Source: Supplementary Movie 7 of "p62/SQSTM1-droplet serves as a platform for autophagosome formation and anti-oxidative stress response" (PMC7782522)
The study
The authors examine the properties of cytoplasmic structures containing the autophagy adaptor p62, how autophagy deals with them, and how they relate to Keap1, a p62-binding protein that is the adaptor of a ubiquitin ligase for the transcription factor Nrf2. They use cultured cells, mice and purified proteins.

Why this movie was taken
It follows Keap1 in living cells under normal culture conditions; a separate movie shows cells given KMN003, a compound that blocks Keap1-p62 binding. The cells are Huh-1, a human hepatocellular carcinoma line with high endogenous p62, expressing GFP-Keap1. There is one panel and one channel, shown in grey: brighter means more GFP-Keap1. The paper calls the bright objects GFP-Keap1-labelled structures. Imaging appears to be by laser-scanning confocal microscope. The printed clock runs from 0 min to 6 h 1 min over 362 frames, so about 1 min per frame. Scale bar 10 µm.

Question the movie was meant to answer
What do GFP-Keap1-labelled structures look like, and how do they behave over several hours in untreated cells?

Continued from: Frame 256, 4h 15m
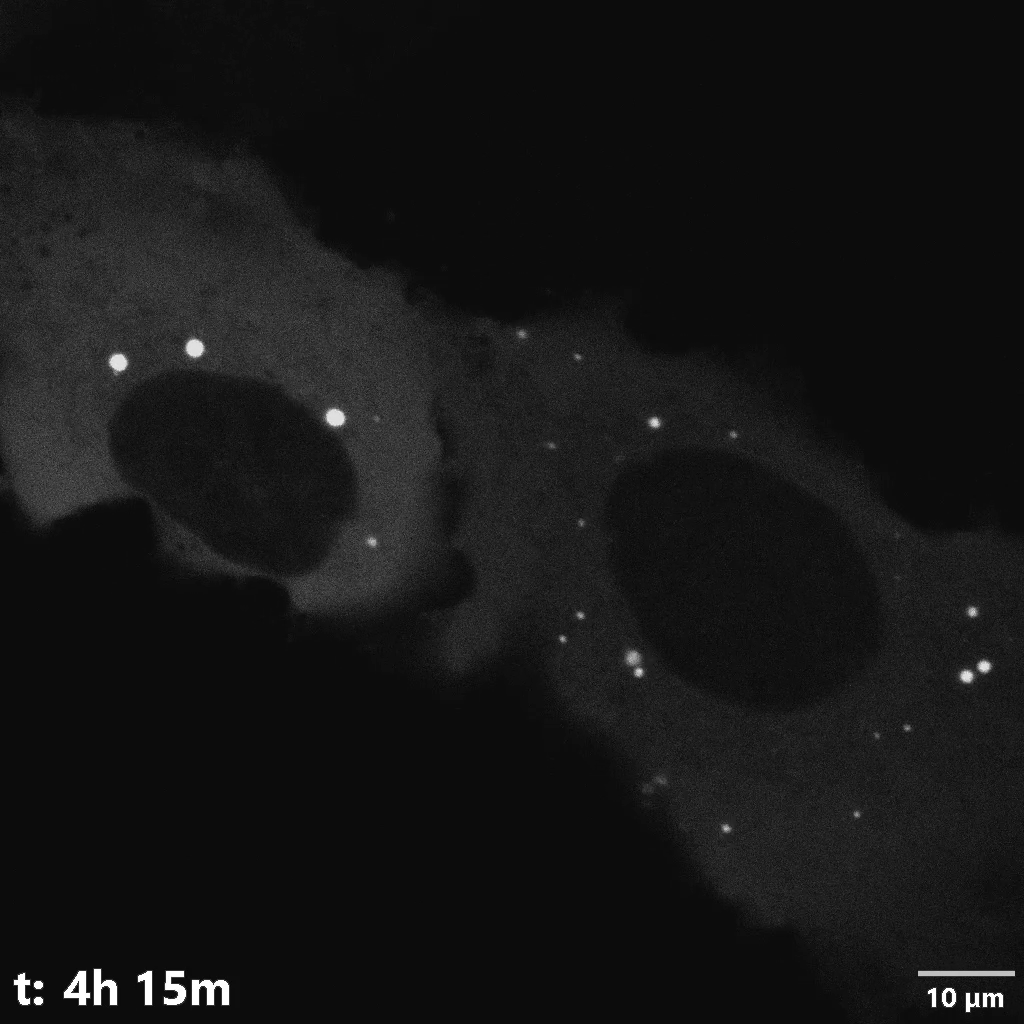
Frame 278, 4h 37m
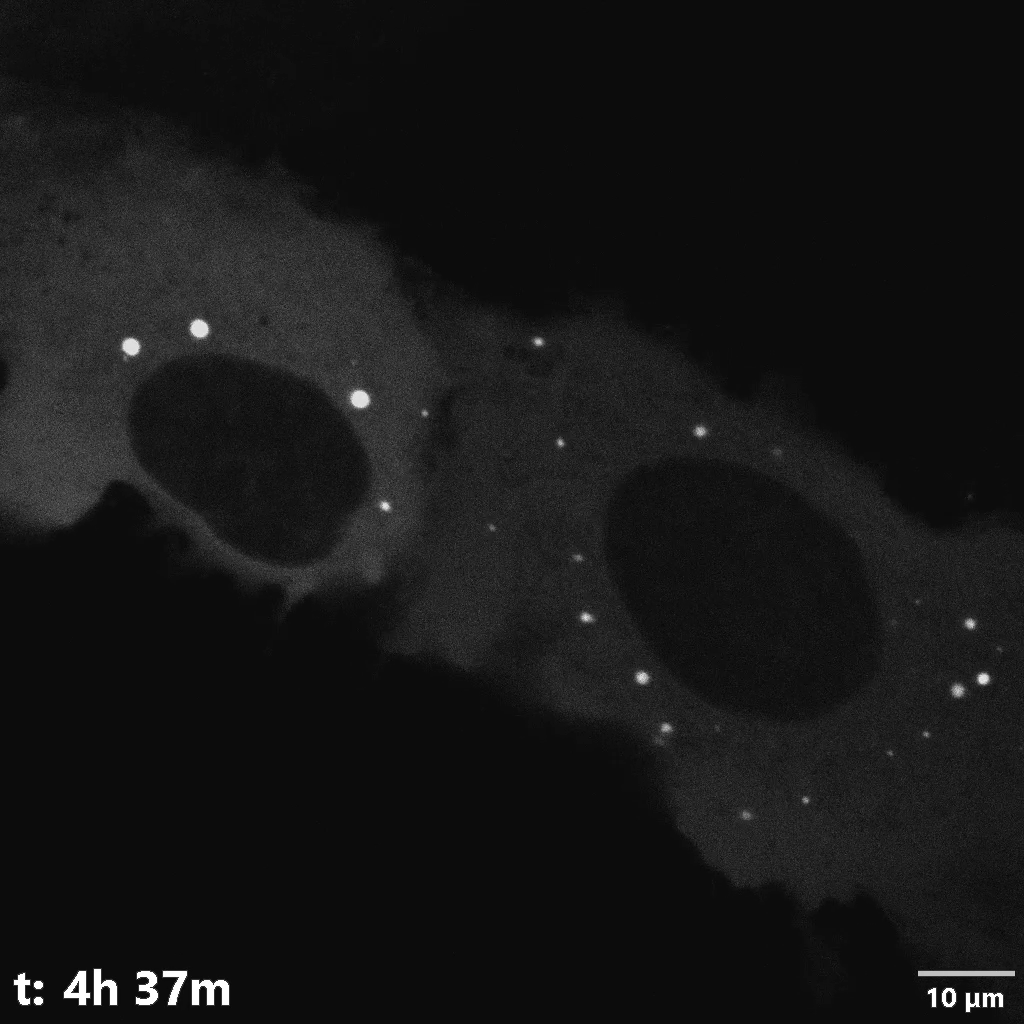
Small bodies in the dimmer cell probably keep merging, and a shed fragment can join a different partner. The small neighbour of the once-largest body's remnant leaves it from 4h 19m and meets another small body; the two draw together from 4h 26m, touch at 4h 35m, and only one slightly elongated body is there at 4h 37m. That fits fusion still relaxing, though overlap in depth is possible. If so, fission and fusion redistribute Keap1 between bodies rather than destroying it.

The remnant is now a smooth sphere about 1.4 µm wide. Its survival argues against rapid autophagic clearance of the whole body. Beyond the nucleus, the two daughters drift from 2 to about 3 µm apart without rejoining. Bodies at the upper nuclear edge slide nearly 5 µm together while the nucleus barely moves, so cytoplasmic flow or shared transport probably carries them.

In the Keap1-rich cell, three large round bodies persist, shifting largely with the nucleus. Its lower margin withdraws, leaving spiky projections that are probably retraction fibres, as the neighbour spreads into the gap.

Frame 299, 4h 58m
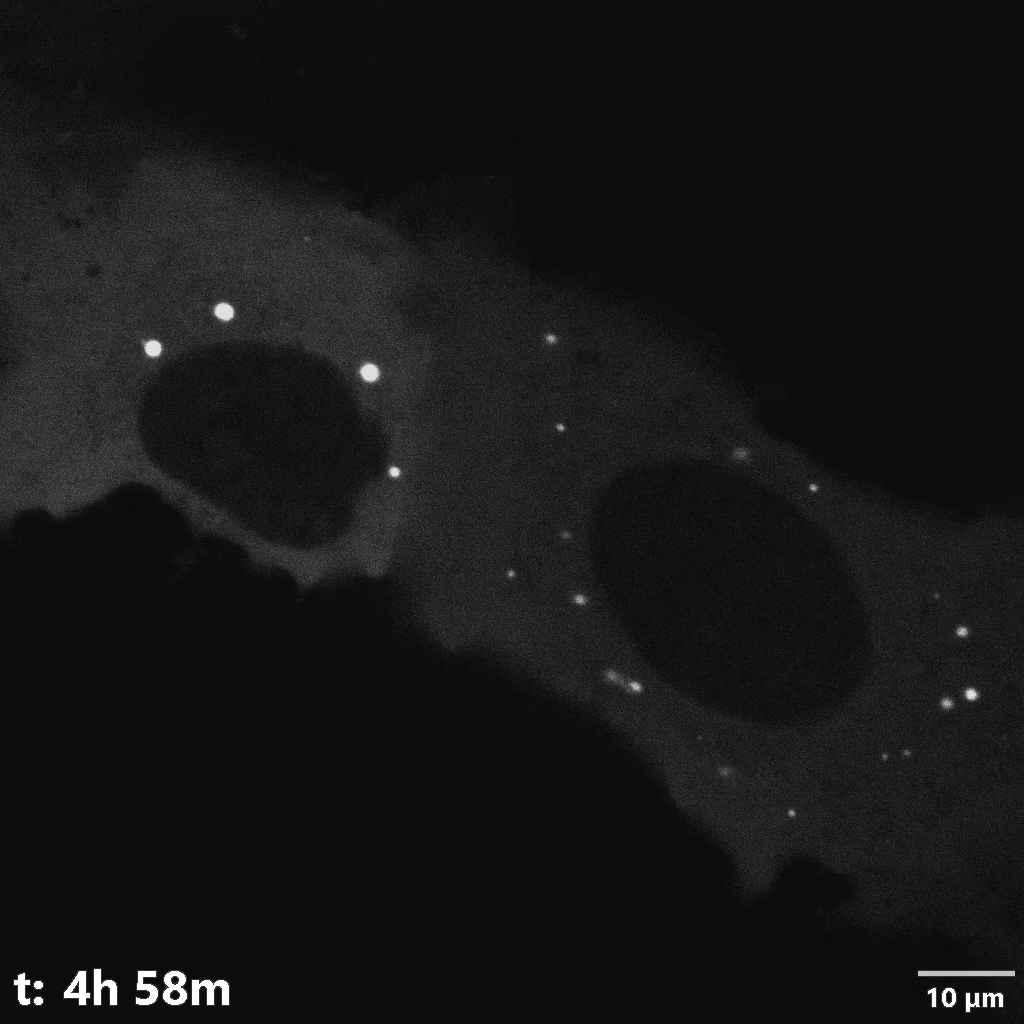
Small bodies are now feeding into larger ones in the Keap1-rich cell. A faint dot lies about 10 µm from the body at the nuclear edge at 4h 37m, closes to 2–3 µm by 4h 44m, and only one body remains from 4h 47m, slightly elongated at first and then round. This steady approach favours directed transport and fusion, although passage out of focus is possible. The three large bodies persist. Farther out, a round Keap1-free compartment about 2.3 µm wide is seen at 4h 48m, then moves inward and shrinks to about 1.2 µm by 4h 58m, as a maturing macropinosome would.

In the dimmer cell, the remnant of the once-largest body gains company rather than falling apart. Two small bodies that had sat together near the cell margin move in, line up with it by 4h 41m, and lie beside it at 4h 49m while the remnant itself is still compact. The group dims at 4h 54m–4h 55m, and by 4h 57m–4h 58m two bodies are joined by a faint bridge. Incoming bodies meeting, and perhaps beginning to fuse, explain this better than fragmentation, though one body overlying another could also look like a bridge. Beyond the nucleus, the fission daughters stay separate, nearly 3 µm apart.

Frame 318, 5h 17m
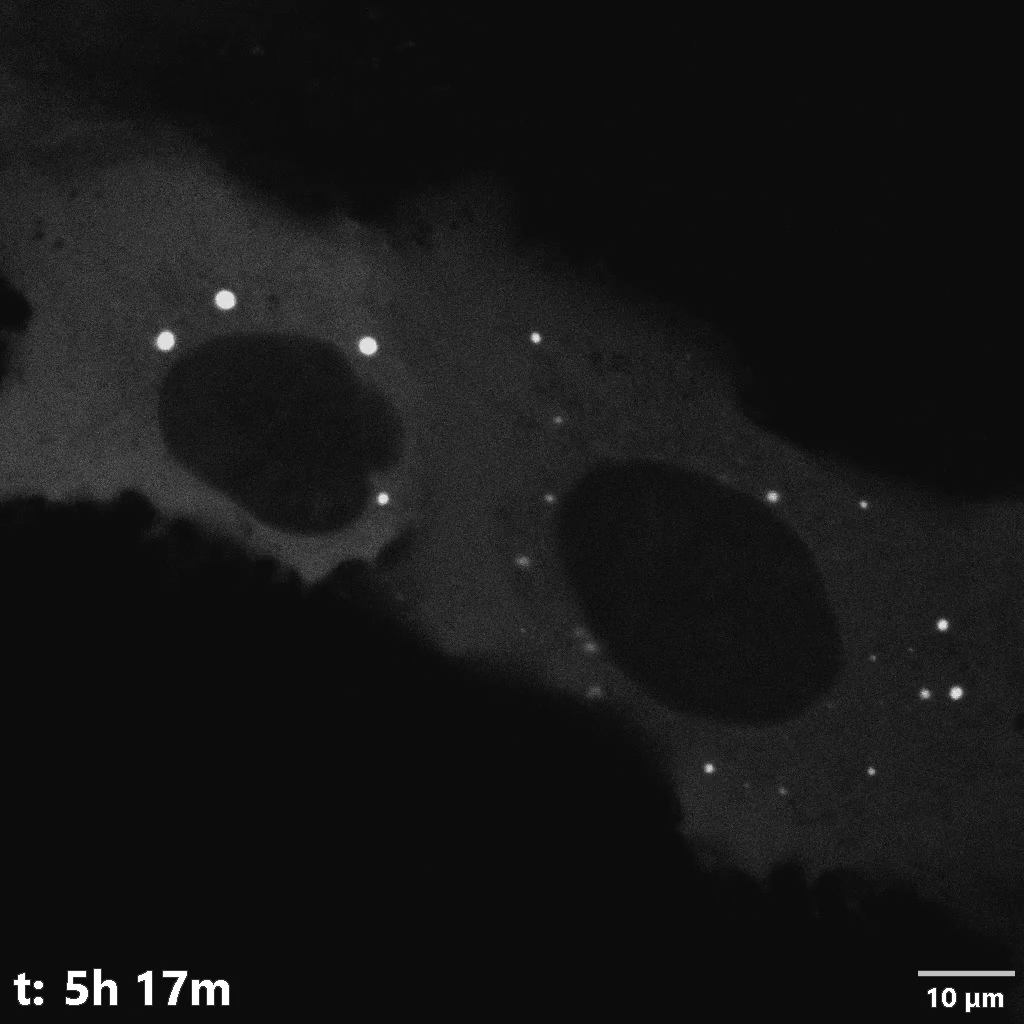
The linked bodies in the dimmer cell, the once-largest body's remnant and the small bodies that joined it, come apart rather than fusing. Their faint bridge persists at 5h 1m and is a short chain at 5h 3m–5h 4m. At 5h 5m one end breaks away as a compact body; by 5h 6m–5h 7m it lies toward the cell margin, while an elongated, blurred body stays by the nucleus. Both then dim, and by 5h 17m three faint spots lie there. Prolonged contact thus did not make one round droplet, so the bodies may have been only tethered, or their mixing may be slow. Autophagic removal is possible, but these and another body nearby blur together, so a local shift in depth could explain much of the dimming.

Two bodies along this cell's upper nuclear edge move about 5 µm away from the neighbour while the nucleus shifts about 3 µm toward it. These opposite movements rule out simple carriage with the nucleus and suggest separate transport or flow. The fission daughters remain apart, now about 3.2 µm.

In the Keap1-rich cell, the three large bodies stay round. The small one slides nearly 4 µm along the nuclear edge by 5h 4m without losing its compact form, so rapid movement need not deform a body.

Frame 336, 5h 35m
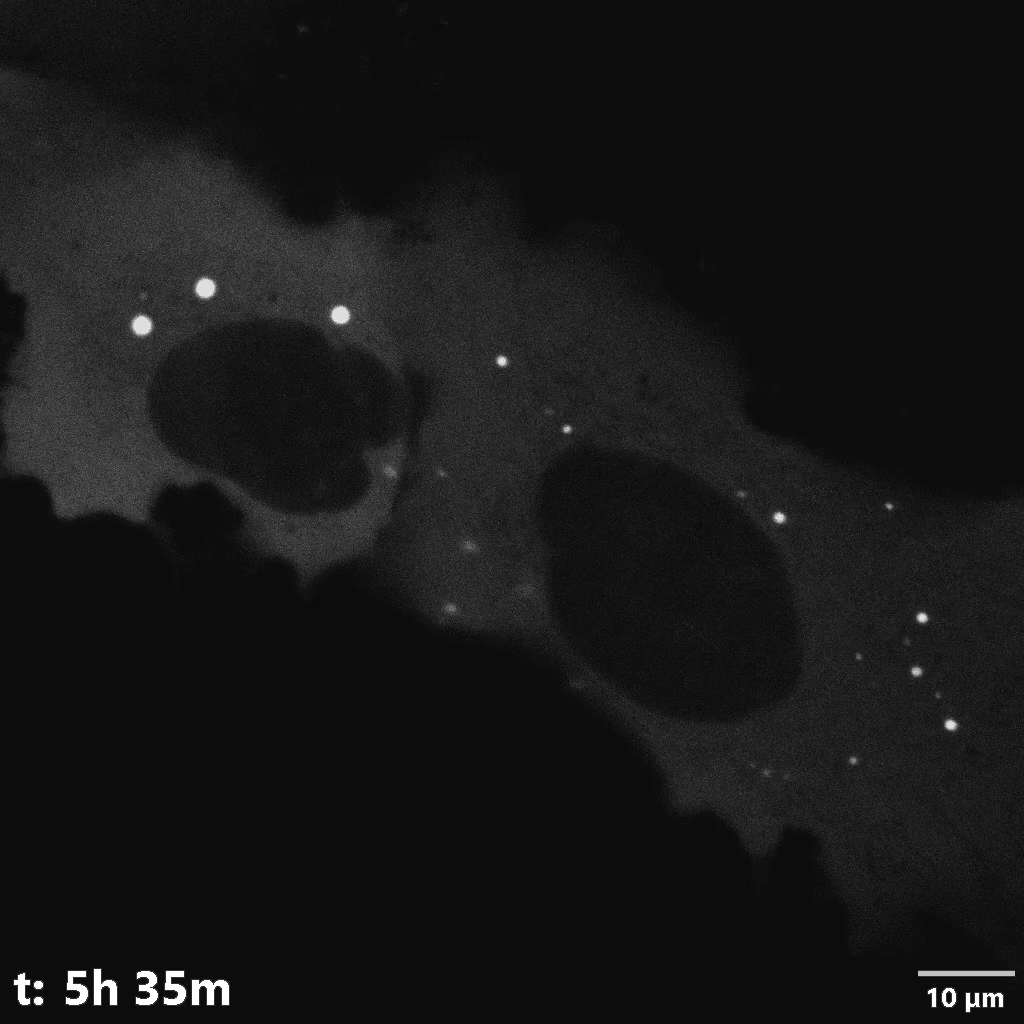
The Keap1 bodies in the dimmer cell now disperse more than they join. Beyond its nucleus, one fission daughter divides again: it is drawn out at 5h 24m–5h 25m, and a tiny body lies beside it at 5h 26m. This fragment reaches the other daughter at 5h 30m but is apart again by 5h 31m. The two daughters move from 3.2 to about 6.5 µm apart, mostly after 5h 26m. The faint bodies on the other side travel several micrometres toward the neighbour, as does the nucleus, while the body at the upper nuclear edge does not follow. A body below the nucleus moves about 10 µm along its margin, is still bright at 5h 28m, then fades and is not discernible by 5h 35m. Autophagic removal or quenching is possible, but so is leaving focus: another small body dims at 5h 29m, then recovers.

In the Keap1-rich cell, the three large bodies stay round at about 2 µm. The small nuclear-edge body is compact until about 5h 33m, then becomes faint and smeared, through defocus, stretching or fragmentation. This cell's lower margin forms deep scallops, probably retraction between adhesions, and a narrow cleft opens toward the neighbour.

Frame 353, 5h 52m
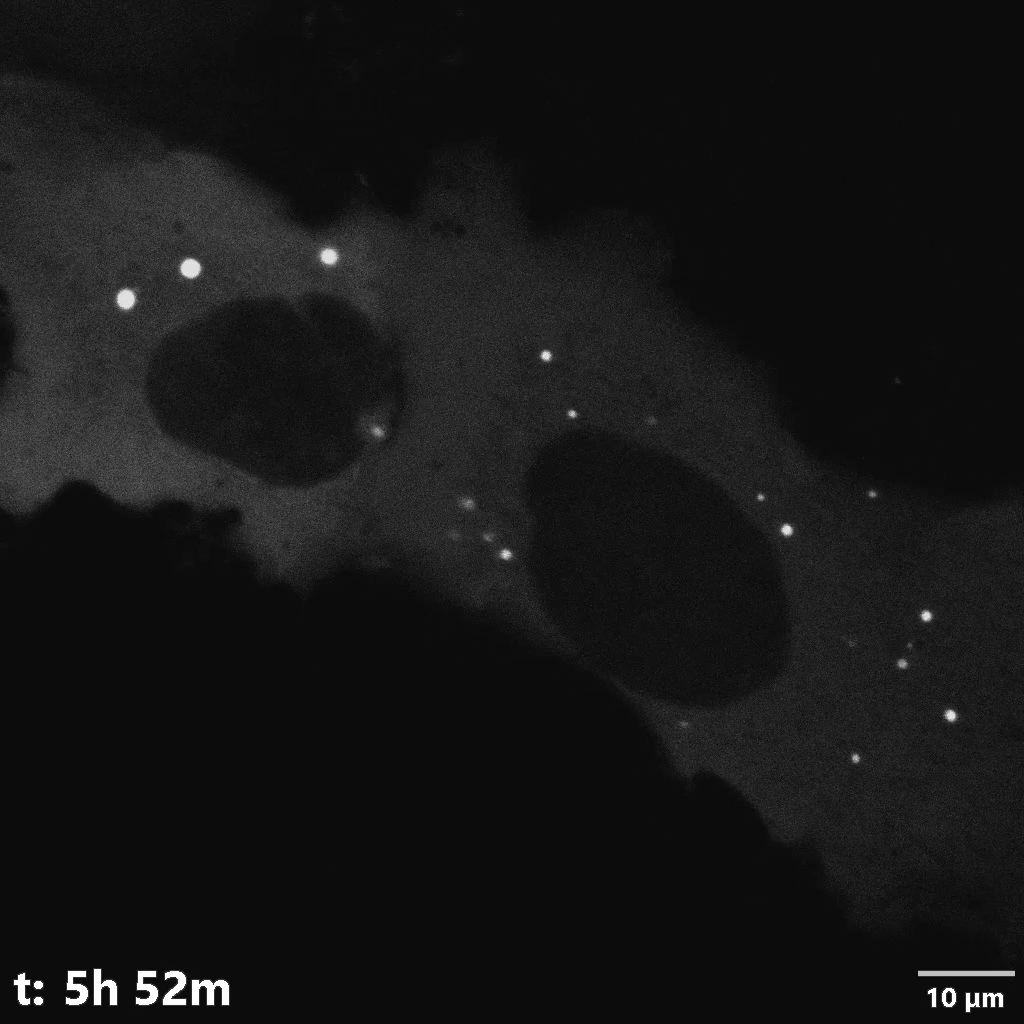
The dimmer cell's faint bodies now show that at least some of the recent dimming was reversible, making permanent Keap1 loss less likely. On the nuclear side facing the neighbour, a diffuse body brightens by 5h 41m and is compact by 5h 44m. Refocusing explains this best, though regathering is possible. Along the lower margin, a small body appears intermittently from 5h 36m, perhaps the one lost from view there, slipping in and out of focus. Small bodies facing the neighbour then draw into a cluster about 7 µm across without visible fusion, probably by shared transport or flow. The fission daughters beyond the nucleus separate slightly further, to about 7 µm; one is pulled into a tailed shape at 5h 49m–5h 51m and is round again by 5h 52m, so it remains deformable and liquid-like. The tiny body between them fades after 5h 39m, so its fate is open.

In the Keap1-rich cell, the small nuclear-edge body regains a compact centre in a nuclear indentation, arguing against its destruction. Three large bodies persist: two stay roughly 7 µm apart, while the third moves about 6 µm outward, twice the nuclear shift, so separate transport or flow adds to cell movement. The cleft widens until 5h 41m, then largely closes, and the deepest marginal scallop fills, so that retraction was reversible.

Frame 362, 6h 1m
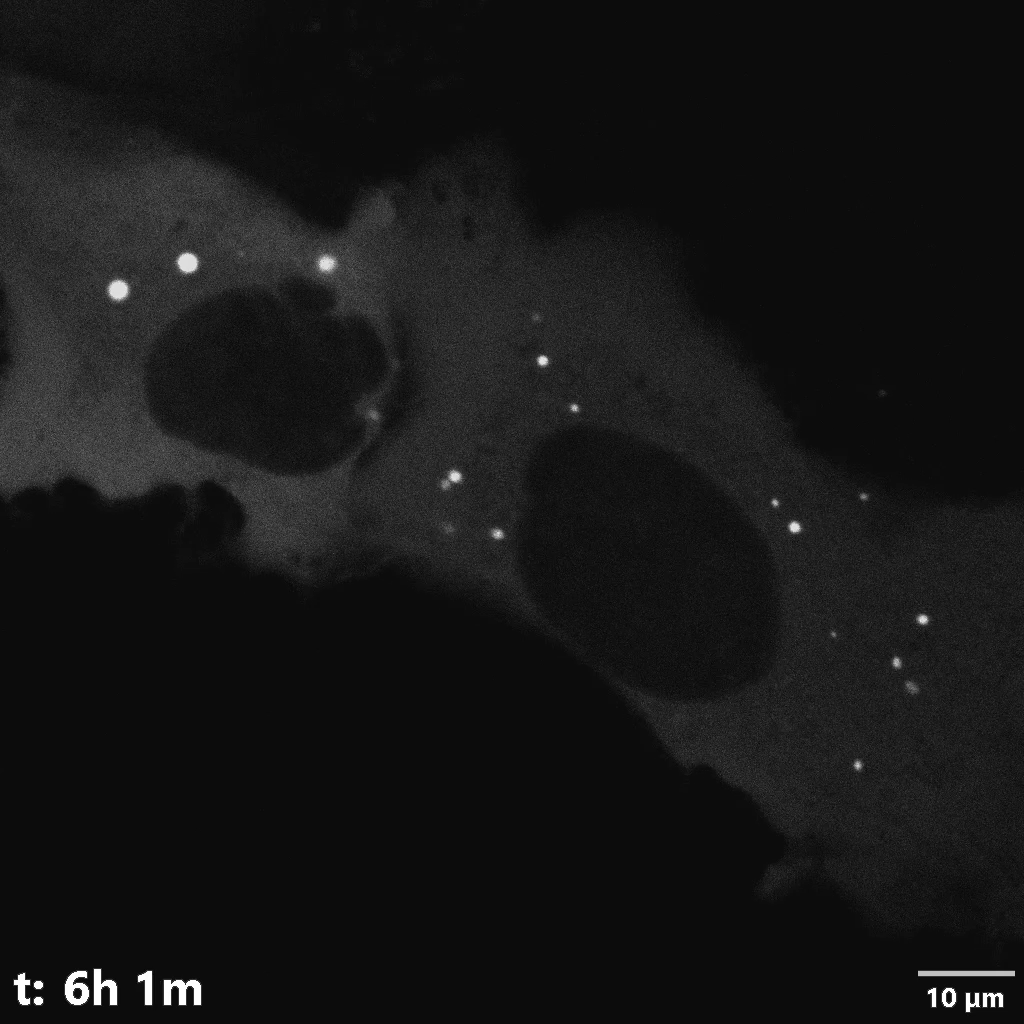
The Keap1 bodies end six untreated hours still moving and reshaping, with encounters that need not end in fusion. In the dimmer cell, the two fission daughters on the far side of the nucleus close from about 7 to 1.5 µm between centres at 5h 57m and apparently touch, then part to about 3 µm by the end. One makes most of the journey, then looks dim and elongated, through defocus, stretching or division. A liquid-like droplet therefore can meet its own sister and not rejoin, unless the two lie at different depths. Facing the neighbour, the diffuse upper body of the cluster sharpens by 5h 54m, again favouring refocusing over regained Keap1. A smaller body stays within about 2–3 µm and shifts around it without merging, so they may be tethered or not truly touching.

In the Keap1-rich cell, the three large bodies stay compact. The nuclear groove widens, setting off a Keap1-poor lobe, probably still attached out of plane. The small nuclear-edge body blurs again, leaving its fate open.

Overall, the movie supports mobile, liquid-like bodies that can fuse and divide; it captures no proven autophagic clearance, and p62's and Keap1's separate contributions remain untested here.

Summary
Huh-1 cells hold GFP-Keap1 in a dispersed cytosolic pool and in round bodies, probably p62 condensates. From other work, Keap1 held by p62 can spare Nrf2 from degradation, and p62 bodies are autophagy targets.

Over six hours the two main cells diverged. In the dimmer cell, one body relaxed from two lobes to a sphere over 3 µm wide (20–53 min). It narrowed between about 1h and 1h 20m, partly by visible shedding, and recovered from a stretch at about 3h. It then shed a fragment and shrank (3h 41m–3h 51m); its remnant persisted, was joined by two small bodies (4h 41m–4h 57m), and the linked group came apart at 5h 5m. A body across the nucleus split at about 4h 8m, and its daughters met at 5h 57m without rejoining.

In the Keap1-rich cell, two bodies fused (3h 16m–3h 18m), and three large round bodies of about 2 µm lasted to the end. Cell reshaping carried many bodies, while others moved independently. Dimming was often reversible, and clearance was never proven.

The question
The movie answers the descriptive question clearly for these two cells. Untreated, the structures are compact, mostly round bodies from under 1 to about 3 µm, often near the nucleus (0 min, 1h 6m, 6h 1m). They persist for hours, move, deform, split (31–34 min, 4h 7m–4h 13m) and fuse (3h 16m–3h 18m). Rounding within a few minutes of these events supports liquid-like behaviour.

It answers only partly what the bodies are made of and what becomes of them. One optical plane confuses dimming with loss, p62 is not visible, and no autophagy marker is present. Internal mobility is not measured here, but in the study's companion bleaching movie a dark spot within a body fills over several minutes, and another study found half-recovery of Keap1 inside p62 bodies in about 3 to 9 minutes, depending on p62 phosphorylation (PMC10350833). In the companion KMN003 movie the bodies fade steadily to little above the cytosol in about three hours; here the large Keap1-rich bodies show no such fading.

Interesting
First, one cell kept large bodies while the other's fragmented, and the dimmer cell's cytosol became about twice as bright above background. Release from the broken bodies is an unlikely main cause: about two thirds of that rise came before the break-up at 3h 41m, and the Keap1-rich cytosol also brightened by over a third in three hours while keeping its bodies. Continued expression, cell thickness or focus is likelier. Confidence is moderate; volumetric imaging with photoconvertible Keap1, with and without translation, would test it.

Second, the pair that fused at 3h 16m, rounding in about 2 minutes, had met closely at 1h 37m and parted. A surface barrier, perhaps membrane or bound protein, could delay fusion, or they lay at different depths. I am confident of the sequence, not the cause. Fast three-dimensional imaging, correlative electron microscopy and FRAP would help.

Third, Keap1-free compartments moved inward from the Keap1-rich cell's margin and shrank, one after ruffling (3.8 to 1.5 µm, 2h 25m–2h 43m) and another later (2.3 to 1.2 µm, 4h 48m–4h 58m). Macropinocytosis is moderately likely; fluorescent dextran, a lipid-droplet dye and the inhibitor EIPA would test it.

